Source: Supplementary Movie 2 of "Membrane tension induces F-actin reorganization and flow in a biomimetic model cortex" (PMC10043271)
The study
The authors encapsulate purified actin, actin-binding proteins and skeletal muscle myosin II in cell-free lipid vesicles (liposomes), let them adhere to charged surfaces, and ask how the membrane and the actomyosin layer affect each other mechanically. A branched actin layer is nucleated beneath the membrane by Arp2/3 and membrane-bound VCA; cofilin and gelsolin are also present. Myosin is loaded with blebbistatin, an inhibitor that is deactivated with 488 nm light.

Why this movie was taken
It is part of the basic description of how liposomes behave on an adhesive surface. One actomyosin liposome sits on a coverslip coated with 2 mg/ml poly-L-lysine. Actin is red and myosin is green; overlap looks yellow. The view is a single confocal plane about 200 nm above the coverslip, not a projection. The printed clock runs from 0 to 1090 s over 219 frames, about 5 s apart. Scale bar 10 µm.

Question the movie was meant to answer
What, if anything, happens over time to the liposome's shape and to the actin and myosin visible in this plane?

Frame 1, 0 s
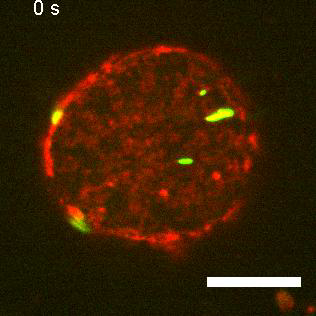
This is a cell-free cortex: a lipid vesicle whose membrane-bound VCA activates Arp2/3, so branched actin assembles against the inner leaflet. Cofilin and gelsolin can sever filaments and, with gelsolin also capping them, keep the network remodelling. Skeletal myosin II forms bipolar filaments that pull on actin once blebbistatin is inactivated; whether the myosin is active here cannot be told from one frame. Poly-L-lysine is positively charged and probably holds the membrane electrostatically, so adhesion tends to spread the vesicle and tense its membrane, while the actin layer may resist or transmit that load. The movie asks how shape and network change as these influences meet.

At the start, the vesicle already has a broad, nearly round profile about 22 µm across just above the glass, consistent with an established contact, though one plane cannot give its height or contact angle. Actin forms a mottled layer across the basal face and a stronger rim, thick along one flank but thin or interrupted elsewhere, so the cortex is uneven from the outset. Myosin is sparse, gathered in a few compact or rod-like assemblies up to about 3 µm long, probably bundled filaments. Some coincide with actin at the rim and others lie over the basal layer; no overall contraction toward a single focus is evident.

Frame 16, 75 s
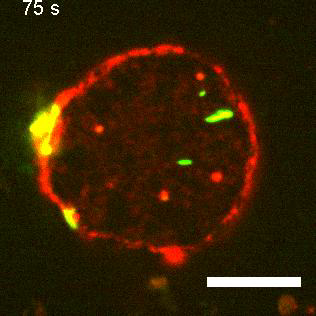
The cortex is reorganising: from about 15 s the mottled basal actin fades, losing over half its signal, while the rim brightens and largely closes its gaps. Photobleaching alone cannot explain this, and the basal myosin rods stay sharp and bright, so the plane has not simply drifted off the base. Some of the actin gathers into discrete spots on the base: two present at the start brighten and two more appear within about 20–30 s. The rest may be carried outward as the contact spreads, or disassemble basally and regrow at the edge; the outline widens only slightly, by roughly 1 µm.

The abrupt event comes between about 30 and 40 s, after the fading has begun, when an actin-rich mass appears outside the established rim on the thick flank. Myosin then accumulates in it within about 10 s and keeps increasing, giving a bulge several micrometres long with faint myosin haze beyond. This could be contents expelled through a local membrane opening under adhesion tension, a bleb-like bulge, or cortex entering the plane from above; the membrane is unlabelled, so rupture is unproven.

The rods on the basal face barely move, arguing against inward contraction there; they are probably anchored or weakly engaged with actin.

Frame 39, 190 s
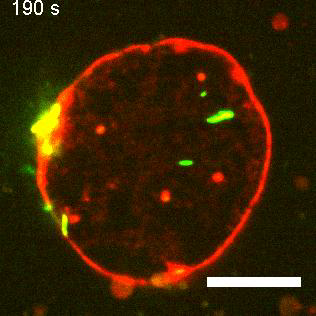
The liposome is now spreading unevenly over the polylysine, probably because adhesion pulls membrane outward wherever the actin layer yields. Its footprint in this plane grows by roughly a fifth. The edge a quarter-turn round from the bulge, where cortical actin was thin and broken, advances about 3 µm, fastest from about 120 to 170 s, until it meets small neighbouring vesicles. The edges facing the bulge also advance, by about 1–2 µm. The flank holding the actomyosin bulge hardly moves and may be pinned there.

Rim actin becomes thinner, smoother and nearly continuous as the edge advances, so the rim is not simply diluted by stretching. Actin may flow in from the upper cortex or reassemble at the edge; a changing membrane angle could also sharpen it. Faint actin patches lie behind the moving front, perhaps cortex left on the base.

The large actin clump is flattened into the rim and gains some myosin signal. One rim-bound myosin rod shifts outward, leaving its actin partner behind, whereas the basal rods stay fixed. This favours adhesive spreading over contraction.

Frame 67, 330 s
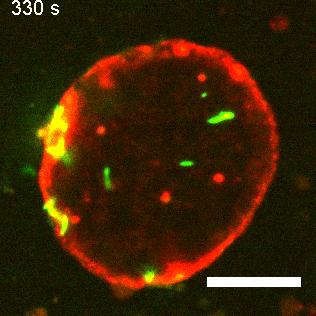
The liposome finishes spreading: its free edges advance less than 1 µm more and stop by about 240 s, with the footprint then about a third larger than at the start. Adhesion is probably now balanced at the edge by membrane tension and the cortex, or the membrane has no more slack to give.

The actin rim stays continuous almost everywhere but, from about 285 s, becomes dimmer in places, wider and grainier, while inner patches appear beside a thin stretch near the bulge. Because the edge is already still, this is a separate step: the dome is probably starting to flatten, so its shallower sides cut more cortex into this plane. Actin flow, growth or peeling from the membrane could also contribute.

A myosin rod enters the plane over the basal face as a blur near 305 s. Its angle and apparent length change every few seconds, so it is probably tumbling freely in the lumen and says little about the dome.

The actomyosin bulge shrinks outside and shifts inward by roughly half a micrometre, its myosin splitting around an actin core. Myosin also builds up at two other rim sites. Local contraction is possible, but the older basal rods remain fixed, so the network is not contracting as a whole.

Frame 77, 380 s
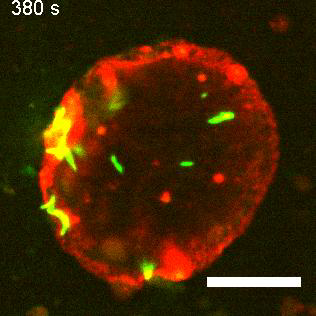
The liposome's edge stays put while its cortex extends inward from it. The smooth actin rim breaks into a dimmer, grainy band, widening from about 1 to 2–3 µm along the flank that had advanced, mostly after 345 s. The likeliest cause is continued flattening: as the dome sinks, its shallow sides put more cortex into this plane. Blurred masses that brighten just inside the rim, one carrying myosin, fit material descending from above. Volume loss could allow this without further spreading, but is not measured here.

An actin strand now lies inside the outer edge, and one actin clump extends about 2 µm inward, so peeling or local contraction also remains possible. The bulge has drawn in its outer tip, while its myosin spreads into a star. The basal rods and actin spots stay put, again arguing against contraction of the base.

The free myosin rod keeps tumbling, appearing nearly end-on at 365 s, so there is still enough fluid between base and dome for a rod over 2 µm long to turn.

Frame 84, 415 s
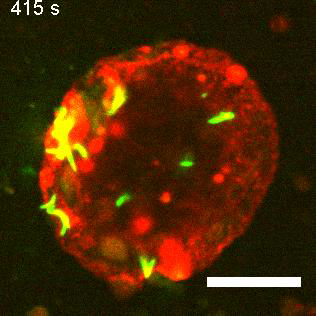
The upper cortex is probably settling toward the base while the liposome's contact edge stays put. Actin masses inside the rim brighten and sharpen almost in place: three beside the bulge, and one near the opposite end of the base that was only a haze at 380 s. Myosin does the same at the inward actin clump, and blurred myosin at the lower rim resolves into a V. Little sideways travel favours descent over contraction or peeling. The older basal rods and actin spots remain sharp, arguing against focus drift.

Along the flank that advanced, grainy actin now reaches about 4–5 µm inward, as expected if a shallower dome meets this plane. Sinking without spreading would require loss of volume, perhaps by leakage, though neither is measured. From 410 s, a faint myosin halo over a fixed rod may be more material approaching.

The tumbling rod blurs, then reappears about 2 µm away within 5 s, supporting free diffusion. The bulge's myosin retracts its outer tip slightly, so local contraction remains possible.

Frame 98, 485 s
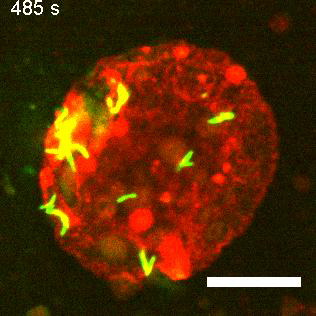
The liposome has probably flattened into a shallow cap, bringing its upper cortex close to the base. Actin spreads inward from the marginal band until a patchy network covers the formerly actin-poor centre, whose signal climbs steadily from about 420 s and roughly doubles by 485 s, while the outer edge stays fixed. Regrowth of basal actin could also fill the centre, but descent better explains why the myosin halo sharpens into a second rod by 440 s, making a V with the fixed one, and why a blurred actin-myosin mass emerges beside it.

The tumbling rod turns once more by 425 s, then lies flat and almost still from 440 s. It is probably caught between the approaching upper and lower cortices, or has bound actin. The other basal rods and actin spots hold position, so central filling is not myosin-driven convergence. Flattening inside a fixed footprint implies loss of internal volume, probably by leakage through a pore, although no opening is visible.

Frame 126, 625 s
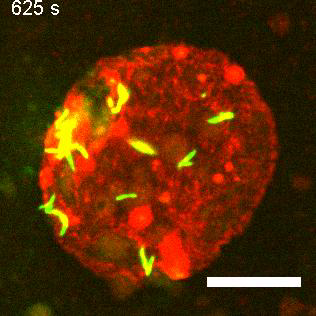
The liposome settles: central actin goes on rising only until about 525 s and then levels off, its contact edge stays fixed, and the blurred masses near the central myosin V and lower rim remain blurred instead of sharpening. The upper cortex has therefore probably almost stopped descending, perhaps because pressure, membrane tension and actin stiffness now balance adhesion.

The one abrupt event is the arrival of a spindle about 3 µm long, rich in both myosin and actin. It is absent at 515 s and fully bright at 520 s, without a preceding haze at that spot, then barely moves for the remaining 105 s. Such sudden entry does not fit slow sinking of the cortex; it was probably a bundle drifting in the lumen that stuck to the basal cortex. If so, some fluid space remained under the dome.

The spindle does not draw in neighbouring actin, and the older rods hold their places, while the thin rod that had tumbled pivots slightly. Myosin can evidently be held there without visibly contracting the network.

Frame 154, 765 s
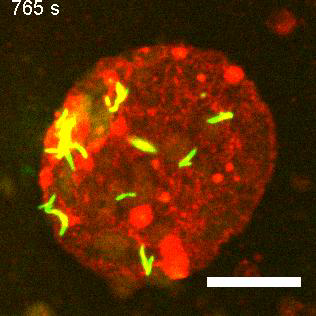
The liposome has reached a near-stationary state: adhesion, membrane tension and the actin layer now probably balance. Over these 140 s its contact edge neither advances nor retracts, and the large actin clumps and basal spots hold position. The blurred mass above the centre grows slightly fainter instead of sharpening, so there is no sign that the upper cortex is still descending.

The fine actin mesh keeps nearly the same signal: the centre stays level or brightens a little and most of the rest dims by only a few per cent. Loss to bleaching or to severing by cofilin and gelsolin is therefore small here, or is matched by new assembly; a steady signal cannot show whether filaments are still turning over.

The myosin star keeps its arms, the spindle stays where it stuck, and one thin basal rod only tilts slightly. The bulge's earlier inward shift has therefore not developed into sustained contraction. Myosin may still be inhibited by blebbistatin, or it may be active but too sparse or too firmly anchored to move this network; stillness alone cannot tell which.

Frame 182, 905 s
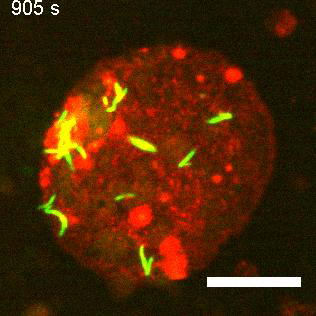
The liposome stays in the same near-stationary state: over these 140 s its contact edge neither advances nor retracts, and the actin clumps, myosin star, spindle and basal rods keep their places.

The main change is an uneven fall in actin signal, mostly from about 780 to 900 s. The mesh and thin rim along the flank that had spread lose roughly a quarter, whereas the centre loses only about 5%, with no spreading or inward flow. Bleaching alone should not spare the centre in this way. Several vesicles outside the liposome dim over the same period, so a small shift of the focal plane probably contributes, cutting less of the shallow margin. Bleaching, or severing by cofilin and gelsolin at the margin, could add to it. Large clumps are too bright in this display to rank their loss.

A gap under 1 µm across in the mesh near the thin rod deepens slightly, perhaps a spot where cortex is missing. The small central spot and the short arm of the central V fade in place, through bleaching, slight tilting or myosin loss. None of these draws actin toward it, so the cortex still shows no contraction, whatever the state of its blebbistatin.

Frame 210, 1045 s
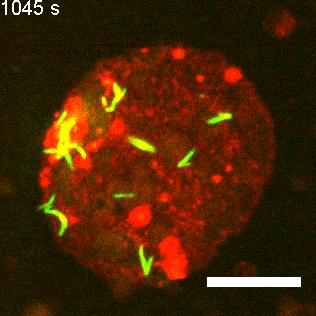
The liposome holds its near-stationary state for another 140 s. Its contact edge does not move, and the actin clumps, myosin star, spindle and both V-shaped assemblies stay in place, so adhesion and the resistance of membrane and cortex probably remain balanced.

One thin basal myosin rod, near the large inner actin clump, is the exception. It swings by roughly 10–15° and looks straighter, mostly before 975 s, then holds its new angle. Its centre hardly moves and nearby actin does not follow, so it is probably tethered at one or a few points and turning by thermal motion or as a bond loosens. A weak motor stroke is possible, but the rod does no visible work on the network.

The fine mesh dims slightly further, and the spindle's flanks look less actin-rich relative to myosin. Continued bleaching is the simplest cause, though slow filament loss through cofilin and gelsolin remains possible.

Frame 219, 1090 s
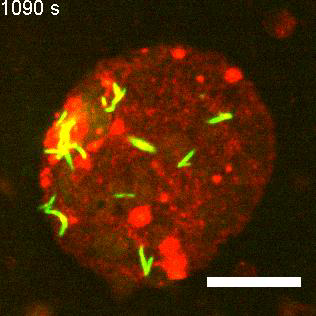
The liposome ends the movie in the same arrested state. Over these last 45 s its contact edge, actin clumps, myosin star, spindle and V-shaped assemblies all hold still, and the thin rod that had swung keeps its new angle. Any change in the fine actin mesh is too small to separate from flicker, so nothing suggests renewed spreading, contraction or cortex turnover.

Taken together, adhesion probably drove most of the change in two steps: the footprint widened from just over 22 to about 26 µm by roughly 240 s, and then, within a fixed edge, cortex that had been a bright rim became a patchy sheet across this plane by about 525 s, probably as the dome flattened. In other work, giant vesicles under osmotic tension leak through short-lived pores (PMC4197780); adhesion tension could similarly permit such flattening, but neither height nor volume is measured here.

Myosin stayed in scattered bundles and never gathered the network to a focus. This cannot tell inhibited motors from ones too sparse or too firmly anchored. In similar liposomes a branched Arp2/3 cortex damped myosin contraction even after light activation (PMC11236970), so the network itself may also resist it.

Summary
Positively charged polylysine holds the vesicle membrane, so adhesion draws it outward and tenses it, while the actin layer beneath follows, resists or yields. From about 15 to 75 s, the mottled basal actin fades, a few basal actin spots form or brighten, and the rim strengthens. Between about 30 and 40 s an actin mass appears outside one flank and gains myosin. By about 240 s the footprint has grown from just over 22 to about 26 µm and the rim is continuous. The bulge flank hardly moves; the greatest advance, about 4 µm, is a quarter-turn away, where rim actin had been thin. From about 285 s the edge stays put while the rim widens and breaks up, and by about 525 s a patchy actin network fills the interior, as blurred masses sharpen almost in place. The dome has probably flattened through volume loss, by leakage rather than by tearing of its upper layer. After that the system is nearly still. A myosin-actin spindle lodges between 515 and 520 s, one rod swings, and fine actin dims unevenly, mostly from 780 to 900 s. Myosin never gathers the network.

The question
This movie answers it partly. In this plane the liposome spreads, stops, and then flattens: the authors' legend identifies the basal and apical layers sharing one slice. Actin shifts from the basal face to a bright rim (0 and 240 s), then reappears as a patchy sheet within a nearly fixed outline (485 s) that persists to 765 and 1090 s. Myosin starts as a few rods, builds up in the flank bulge and at other sites, and then stays in scattered bundles without whole-network contraction. A bare liposome in the same study, on a denser polylysine coating, also spreads and appears to flatten, so adhesion can suffice without actin or myosin. Its upper membrane then opens as a growing disc; no such hole crosses the actin sheet here. Height and volume are not measured, the membrane is unlabelled, and this one liposome has no matched control, so smaller pores and a contribution from myosin remain open.

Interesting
1. Basal actin clears as the rim brightens, before most of the spreading, and some gathers into spots while basal myosin rods stay sharp. Membrane tension might drive actin outward, or favour disassembly below and assembly at the edge. The redistribution is clear, its cause uncertain. Photoactivated actin marks would separate flow from turnover; varying polylysine or osmotic tension would test the trigger.

2. The bulge at 30–40 s carries a faint myosin haze outside it, strongest near 150 s and still present at 330 s. A local pore may have released contents early, later allowing flattening. Confidence is low to moderate, because external myosin could give the same haze. A membrane label, a lumenal dye and z-stacks would show a breach and any volume loss.

3. Myosin rods stay at fixed basal sites for many minutes while the actin around them clears and returns, so they may be held by the membrane or surface rather than by the visible mesh. The fixity is clear, the anchor a guess. Actin-free liposomes, neutral lipids and controlled blebbistatin inactivation would distinguish surface binding from actin attachment.

